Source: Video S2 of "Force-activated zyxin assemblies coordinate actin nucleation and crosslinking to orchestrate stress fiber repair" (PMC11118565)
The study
The authors rebuild parts of stress fiber repair from purified proteins on glass, without cells, and test how the LIM-domain protein zyxin works with the actin regulators VASP and ɑ-actinin. Myosin motors (myosin Va and VI in the basic assay) fixed to a coated coverslip pull on actin filaments when ATP is added. Elongated zyxin accumulations along filaments under motor force are called patches.

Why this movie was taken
It is part of the two-protein test of zyxin with VASP. TIRF microscopy; 25 nM zyxin-Halo:JF646, 50 nM VASP-Halo:JF549, filaments with 30% ATTO 488-labeled actin, no added profilin or G-actin. After a title card come example clips. The last frame has four stacked strips: merge (zyxin magenta, VASP yellow, actin cyan), then zyxin, VASP and actin alone in inverted grey (darker means more signal). Images were taken every 1 s; the clock is minutes:seconds; scale bar 2 µm. Layout and timing of the other clips were not checked.

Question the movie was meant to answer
Does VASP associate with zyxin on actin filaments, and if so, where and for how long?

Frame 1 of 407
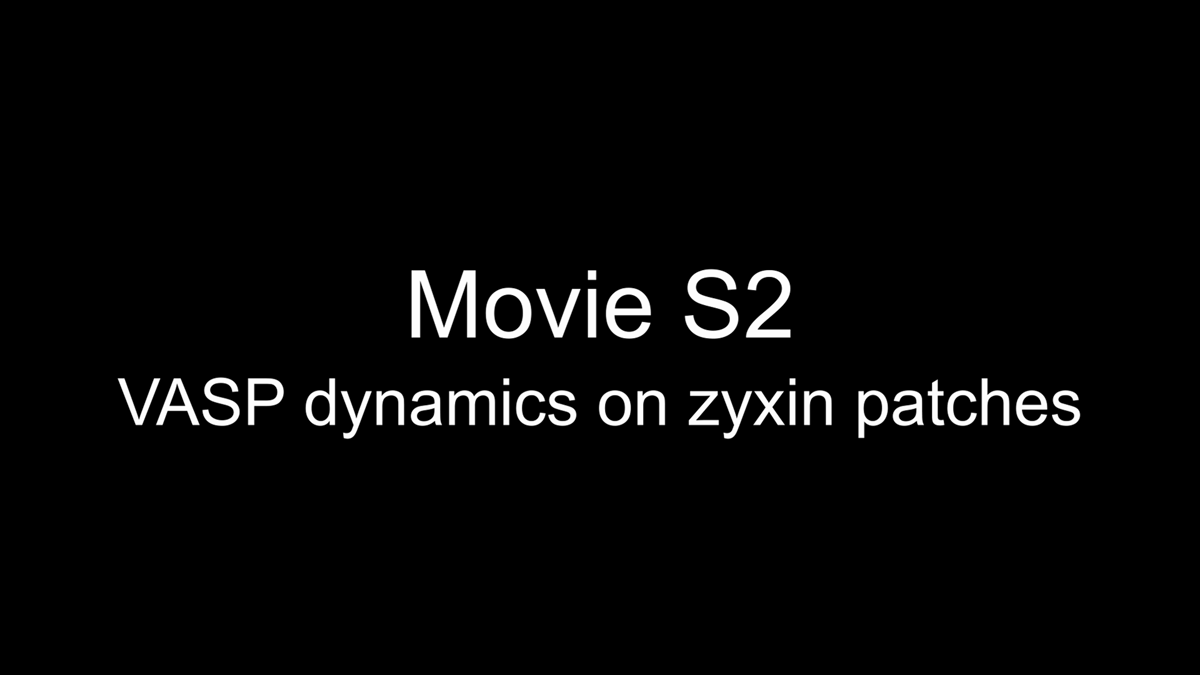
The system is a minimal, cell-free version of stress fiber repair: actin filaments lie on a coverslip coated with fixed myosin motors, with zyxin and VASP free in solution. Myosin Va walks toward the barbed end and myosin VI toward the pointed end, so once ATP is added, the two motors should pull against each other on the same filament and put it under tension. In other work, zyxin's C-terminal LIM domains bind strained actin, and in cells zyxin gathers where stress fibers tear. Its N-terminal proline-rich repeats bind the EVH1 domain of VASP, a tetramer that also binds actin filaments and speeds their elongation.

The experiment asks whether zyxin patches alone can recruit VASP, or whether VASP binds filaments independently of them. Matching position, arrival and loss of the two signals would favor recruitment. With no added profilin or G-actin, the test is mainly of binding rather than VASP-driven filament growth.

The frame is only a title card, "VASP dynamics on zyxin patches," so no filament, zyxin or VASP is visible yet. The title presumes that VASP meets zyxin patches, but the state of the system and the timing of any association remain to be seen.

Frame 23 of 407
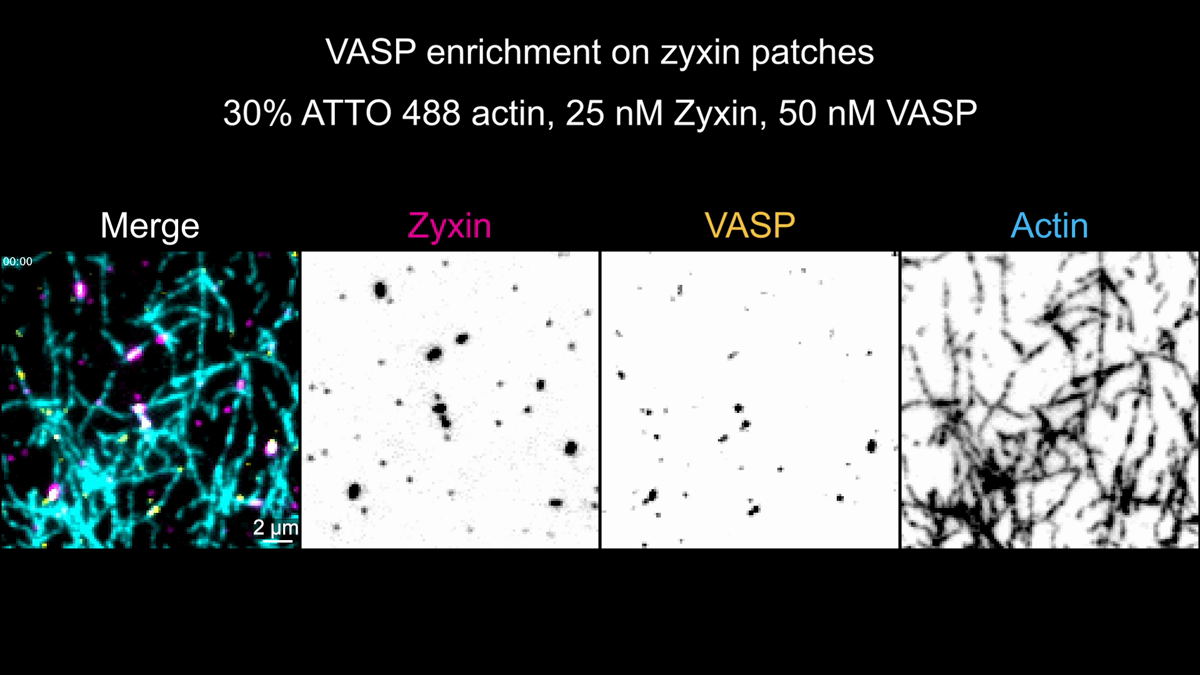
Zyxin has already gathered into a few compact accumulations among crowded actin filaments, and VASP sits on some of them at clock time 00:00. The strongest overlaps are a neighbouring pair of zyxin spots near the centre, one near the right edge and one at lower left. Two large zyxin spots in the upper part carry only faint VASP, and several others show none that is clear. VASP also forms spots with little or no zyxin, so some of it probably binds actin or glass independently.

Neither protein evenly coats the filaments, and the densest actin tangle is not the richest in zyxin. Zyxin therefore does not simply follow actin abundance, as expected if it selects strained sites, though one frame cannot show force. The uneven overlap fits VASP binding zyxin's proline-rich repeats, with recruitment varying or lagging between patches. Order of arrival and dwell time remain unknown, and the display contrast may hide weak filament binding.

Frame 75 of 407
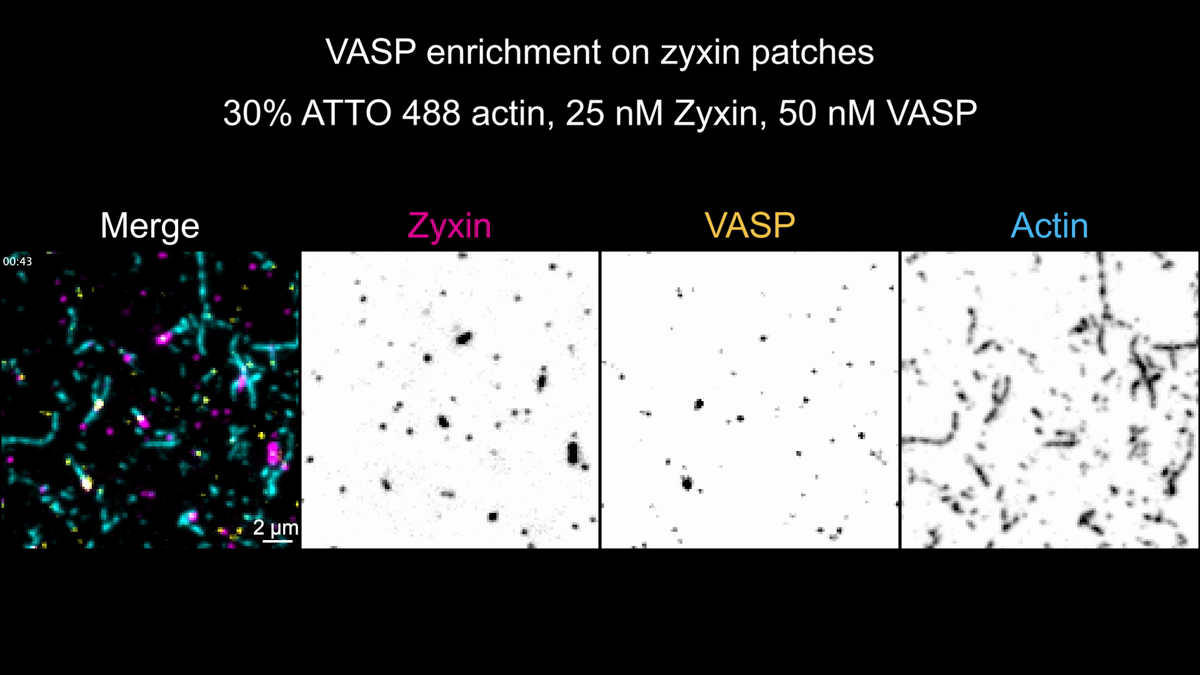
The motors are tearing the actin network apart: in 43 s the long, crowded filaments become mostly short, scattered pieces, and the area they cover falls by more than half. Myosin pulling probably breaks the filaments, and with no G-actin supplied they have little means of regrowing, though bleaching may add to the dimming.

Zyxin patches gain VASP and then fail abruptly. One upper patch with faint VASP at the start gains it within a second; the highest one gains it unevenly over about 12 s, supporting recruitment of VASP after zyxin. The highest patch keeps lengthening until 00:15 although a pale gap has opened in the actin beneath it by about 00:11, so zyxin with VASP is probably bridging a broken filament. It then collapses within one second at 00:16. The central patch swells with both proteins and loses more than half its zyxin in that same second; patches at lower left and in the upper part had already collapsed this way at 00:03 and 00:08. VASP goes with the zyxin or within about a second. Sudden unloading as fragments part is a likely trigger, but force is unseen.

The partnership is not fixed, however. The patch near the right edge lengthens and keeps its zyxin but loses most of its VASP after about 29 s, while two late VASP-rich spots on actin fragments carry only modest zyxin. VASP therefore probably exchanges separately as well, and zyxin amount alone does not set its level.

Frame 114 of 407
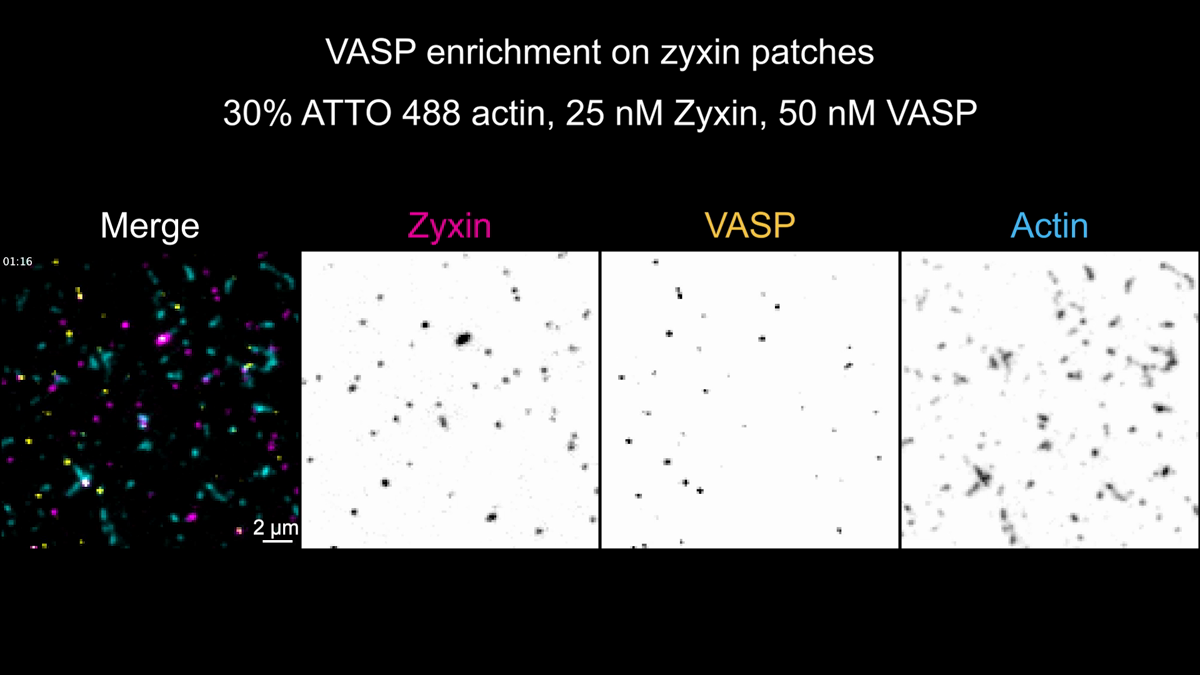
Motor-driven breakdown continues, and as the filaments run out, most large zyxin patches go with them. Few long filaments are left by 00:54 and only short, dim fragments remain at 01:16, though bleaching may add to the fading. The large zyxin patch near the right edge is still at full size at 00:48, weakens slightly, then loses about two thirds of its zyxin in one second at 00:51. Actin right beside it hardly changes in that second, so zyxin probably let go when the fragments it held lost their load or came apart. It carried little VASP by then, so VASP is neither needed to hold such a patch nor needed for it to collapse.

The central patch shows the other kind of loss: zyxin and VASP both strengthen by 00:48, VASP is largely lost by 01:00, and zyxin then fades more slowly. VASP therefore can leave before its zyxin platform, as expected for reversible EVH1 binding, although fluorophore bleaching could contribute. The upper zyxin patch persists throughout with little VASP, whereas a small spot on a lower-left fragment keeps both proteins. At 01:05 a bright VASP spot appears briefly on an actin fragment without clear zyxin, so some VASP probably binds actin directly.

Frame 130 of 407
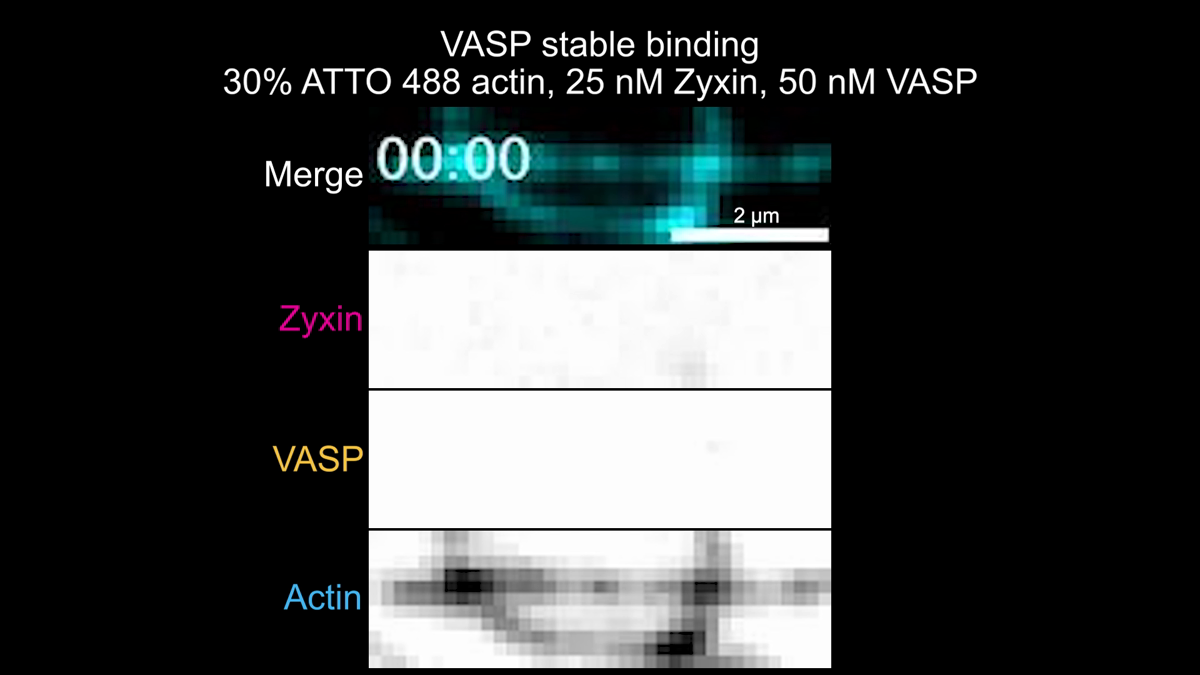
This new clip starts before any zyxin patch has formed: at 00:00 intact actin filaments cross and run close together, but neither zyxin nor VASP has built up along them. The clock has restarted, so these whole filaments are a separate example and not recovery of the fragments seen at 01:16.

Abundant actin is therefore not enough to gather either protein. The filament crossings and overlaps, where actin is densest, hold at most a faint haze of zyxin at the lower right junction and a barely detectable VASP speck at the crossing above it. These weak signals do not coincide, and may be background or brief single-molecule binding. The bare state is expected if zyxin's LIM domains need strained actin and the motors have not yet loaded these filaments enough, though force is not visible here.

The label "stable binding" predicts long-lived VASP. This empty start should reveal whether zyxin arrives first and whether VASP then stays with it.

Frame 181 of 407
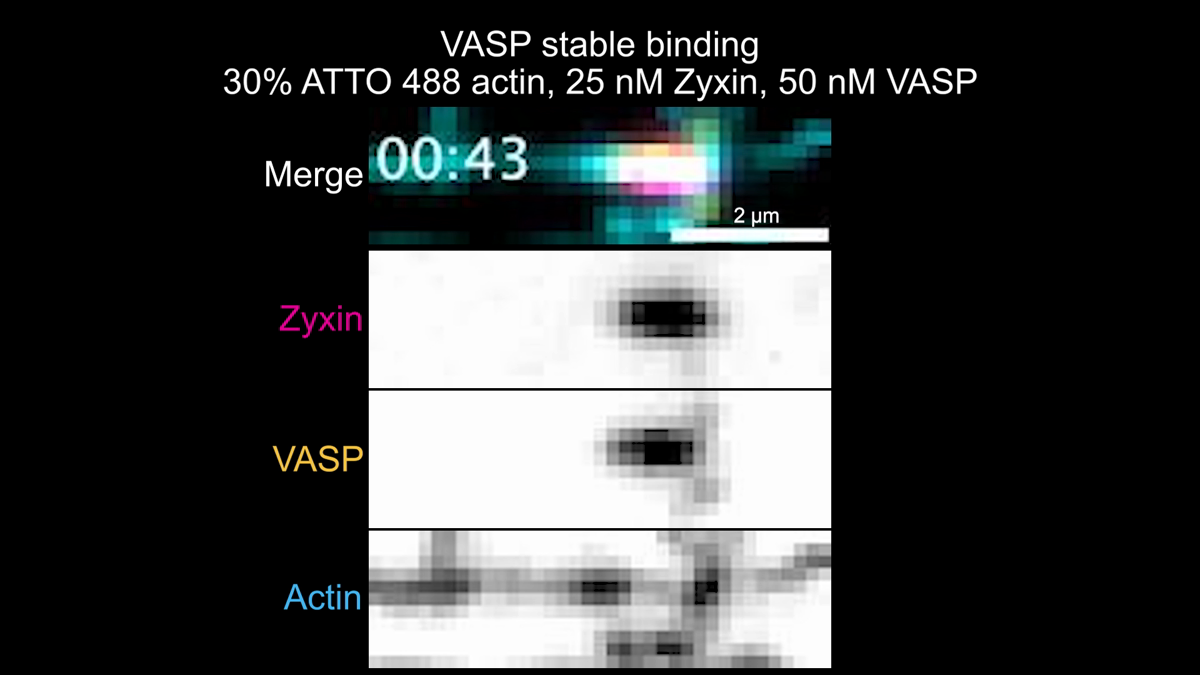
Zyxin builds the patch first and VASP joins later, the order expected if zyxin recruits VASP. Zyxin appears faintly at the upper filament crossing by 00:08, is clear by about 00:15 and grows steadily. VASP there only flickers until 00:37, then jumps within a second at 00:38 and is strong by 00:43, as the patch lengthens along the filament. A lag of about 30 s followed by a jump suggests that tetrameric VASP may need enough clustered proline-rich repeats to hold it by several contacts at once.

The motors are moving the actin meanwhile. The point where the curved filament meets the straight one slides close to 1 µm toward the crossing between about 00:28 and 00:43, so the patch now spans a paler stretch between that dense point and the crossing. Such pulling could load this stretch, although the force itself is unseen, and zyxin again does not track filament amount.

Not every patch matures. Zyxin on the curved filament is gone by 00:28, as that filament shifts. At the lower junction, zyxin fades from 00:34 while VASP lingers, and both drop together at 00:42, about when the curved filament loses its link to the straight one. Weaker VASP along the crossing filament, with little zyxin, suggests some direct actin binding.

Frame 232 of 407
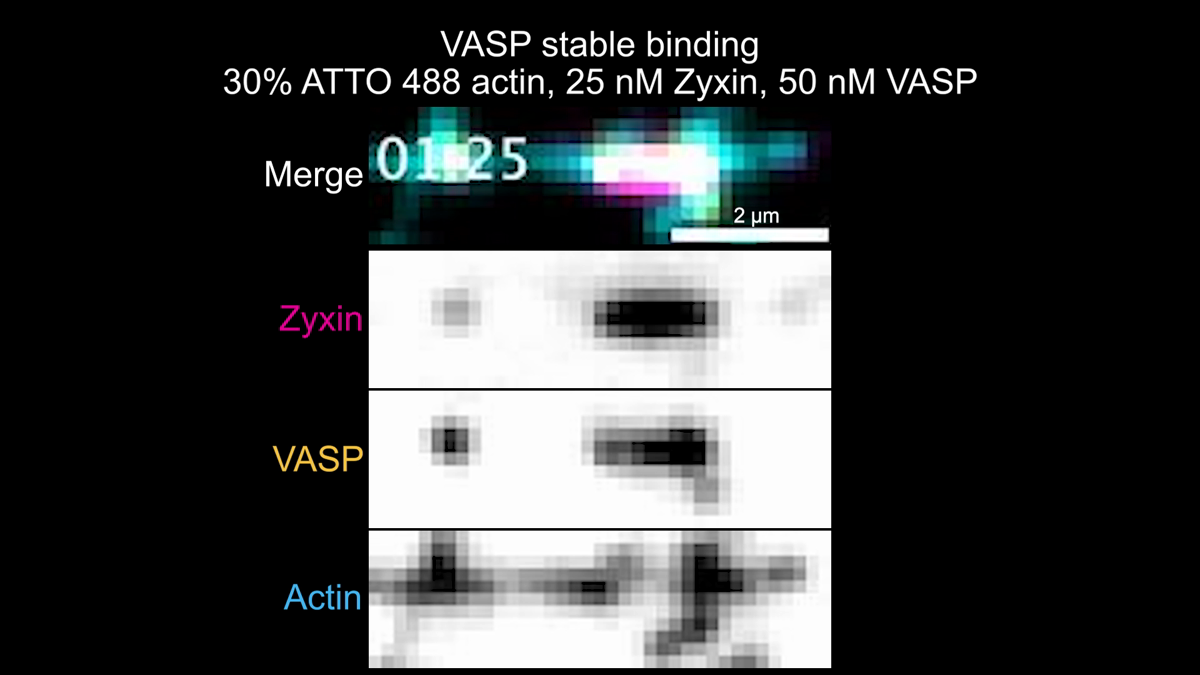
VASP now stays on the zyxin patch, present in every second from 00:43 to 01:25, so its dwell here exceeds 45 s counted from its jump at 00:38. Zyxin extends the patch by about a quarter, from roughly 1.2 to 1.5 µm, mostly away from the crossing, and VASP spreads with it. VASP is not locked in place, however: from about 00:47 it repeatedly thins or separates into two foci and fills in again while zyxin stays continuous. Lasting occupancy probably reflects many VASP tetramers exchanging or rearranging on a zyxin scaffold.

The left filament crossing gives a useful comparison. VASP lands there without clear zyxin at 00:53 and is gone after about 4 s. At 01:07 zyxin and VASP arrive in the same second, and both remain at 01:25. Modest zyxin therefore seems enough to hold VASP, and a large store is not required, although one site cannot prove it. Another VASP spot without clear zyxin, above the main crossing, lasts from about 00:54 to 01:05, so independent binding can also last several seconds.

By 01:25 actin beneath the patch is bent and pale toward the crossing, weaker relative to the neighbouring strand than at about 01:10. The filament may be thinning or breaking there, with the patch bridging the weak stretch, but a break is not resolved.

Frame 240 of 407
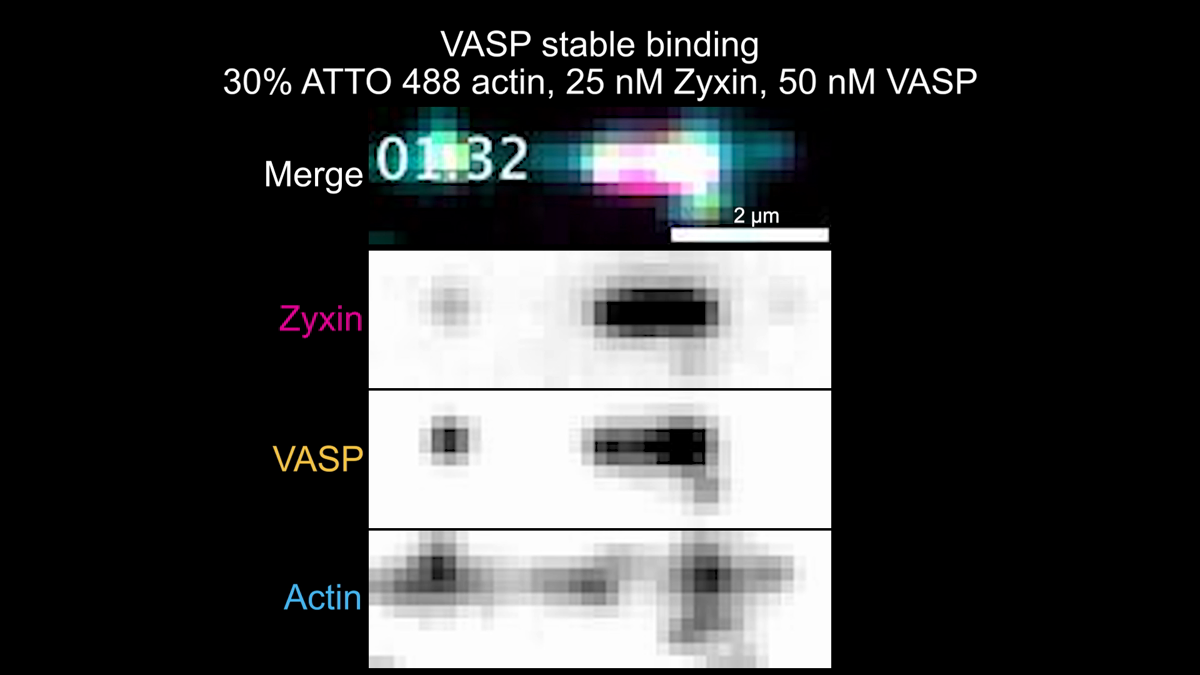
The zyxin patch keeps its VASP with no lasting change in extent, bringing VASP's observed stay here to about 54 s. VASP remains strongest beside the crossing and reaches weakly down the crossing filament, where zyxin is faint. Its signal thins mid-patch at 01:29 while zyxin stays continuous, then fills in by 01:32. That fits VASP exchanging on a steadier zyxin scaffold, but so short a dip could be fluctuation. The deeper fall at 01:31 is not unbinding: zyxin, VASP and actin all dim and blur together, as in a brief focus loss.

At the left crossing, VASP has now lasted about 25 s over weak zyxin, so long VASP residence does not need a large patch. Dense actin or a few zyxin contacts probably help hold it.

Actin beneath the main patch stays pale, yet the segments on either side have not visibly separated. The patch could be bridging a weakened stretch, but surface motors could equally hold the segments in place.

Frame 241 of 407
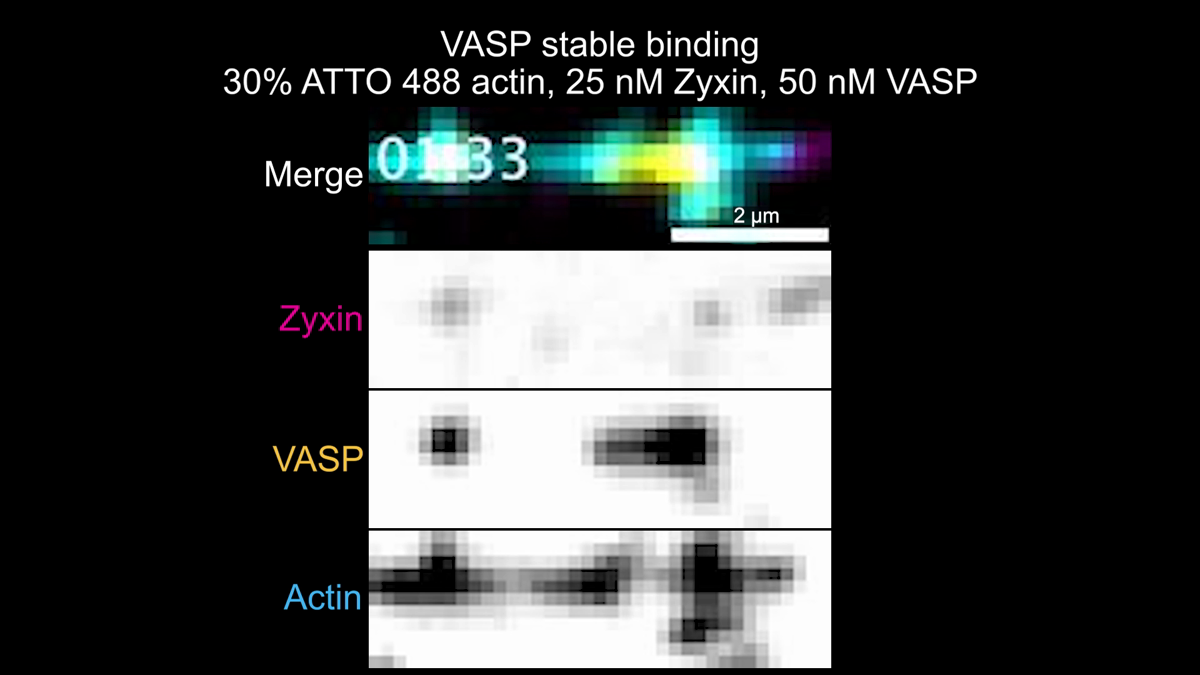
Zyxin abruptly abandons the main patch while VASP stays. Within one second the continuous zyxin stretch falls to a faint spot at the crossing, yet VASP keeps almost the same extent and strength. The weak zyxin at the left crossing is unchanged, so bleaching or a lost zyxin channel cannot explain this. Such a fast, collective loss fits sudden relief of filament strain, as LIM domains would lose their binding sites together. Actin brightens across the field, probably a focus or illumination effect, and remains pale beneath the former patch, but no clean break or recoil is resolved.

VASP may now be holding actin through its own filament-binding domains. Alternatively, if channels were captured sequentially, VASP may have been imaged just before the patch failed; the next frames should distinguish these. If VASP remains, the earlier picture of a steadier zyxin scaffold needs revising.

Elongated zyxin also strengthens near the filament's right end without clear VASP. It could be a displaced remnant or new binding.

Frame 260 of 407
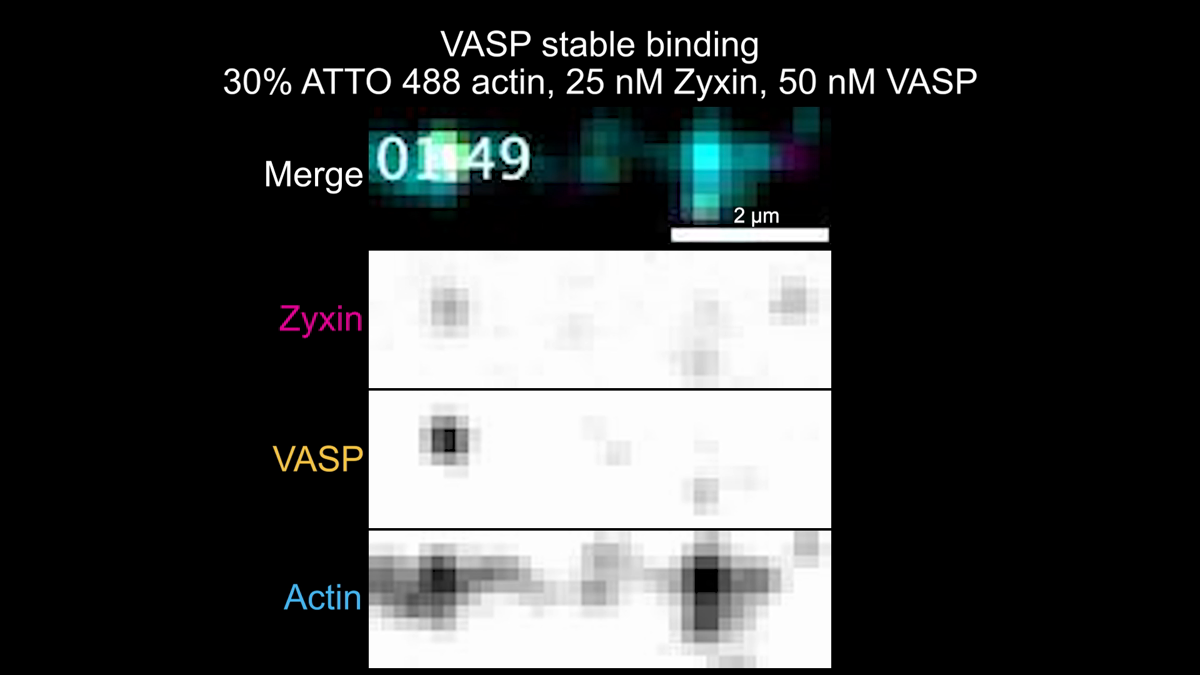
The main patch has now failed completely: VASP is gone by 01:34, one second after zyxin's loss was seen at 01:33. The idea that VASP might hold this actin on its own is therefore not supported. The mismatch at 01:33 was a lag of about a second or less, or sequential channel capture; actin regaining focus a second after the other two channels around 01:32 makes sequential capture likely. VASP's stay here, about 55 s, ended with its zyxin scaffold, and neither protein rebuilds the patch by 01:49.

Actin in the stretch the patch had covered drops at 01:34, typically to about 40% of the neighbouring strand, compared with about 60% just before. The segment on the side away from the crossing then thins into faint pieces. Two readings fit: the filament broke, relieving strain and releasing zyxin with its bound VASP, or zyxin had been bridging a stretch already broken and gave way. The study's companion movie shows a LIM-protein patch holding across an open actin gap before vanishing all at once. Bleaching may add to the fading.

VASP at the left crossing survives with modest zyxin, now for about 42 s, so the loss was local. VASP on the crossing filament only fluctuates, while zyxin comes and goes near the right filament end without clear VASP. Zyxin alone therefore does not guarantee recruitment.

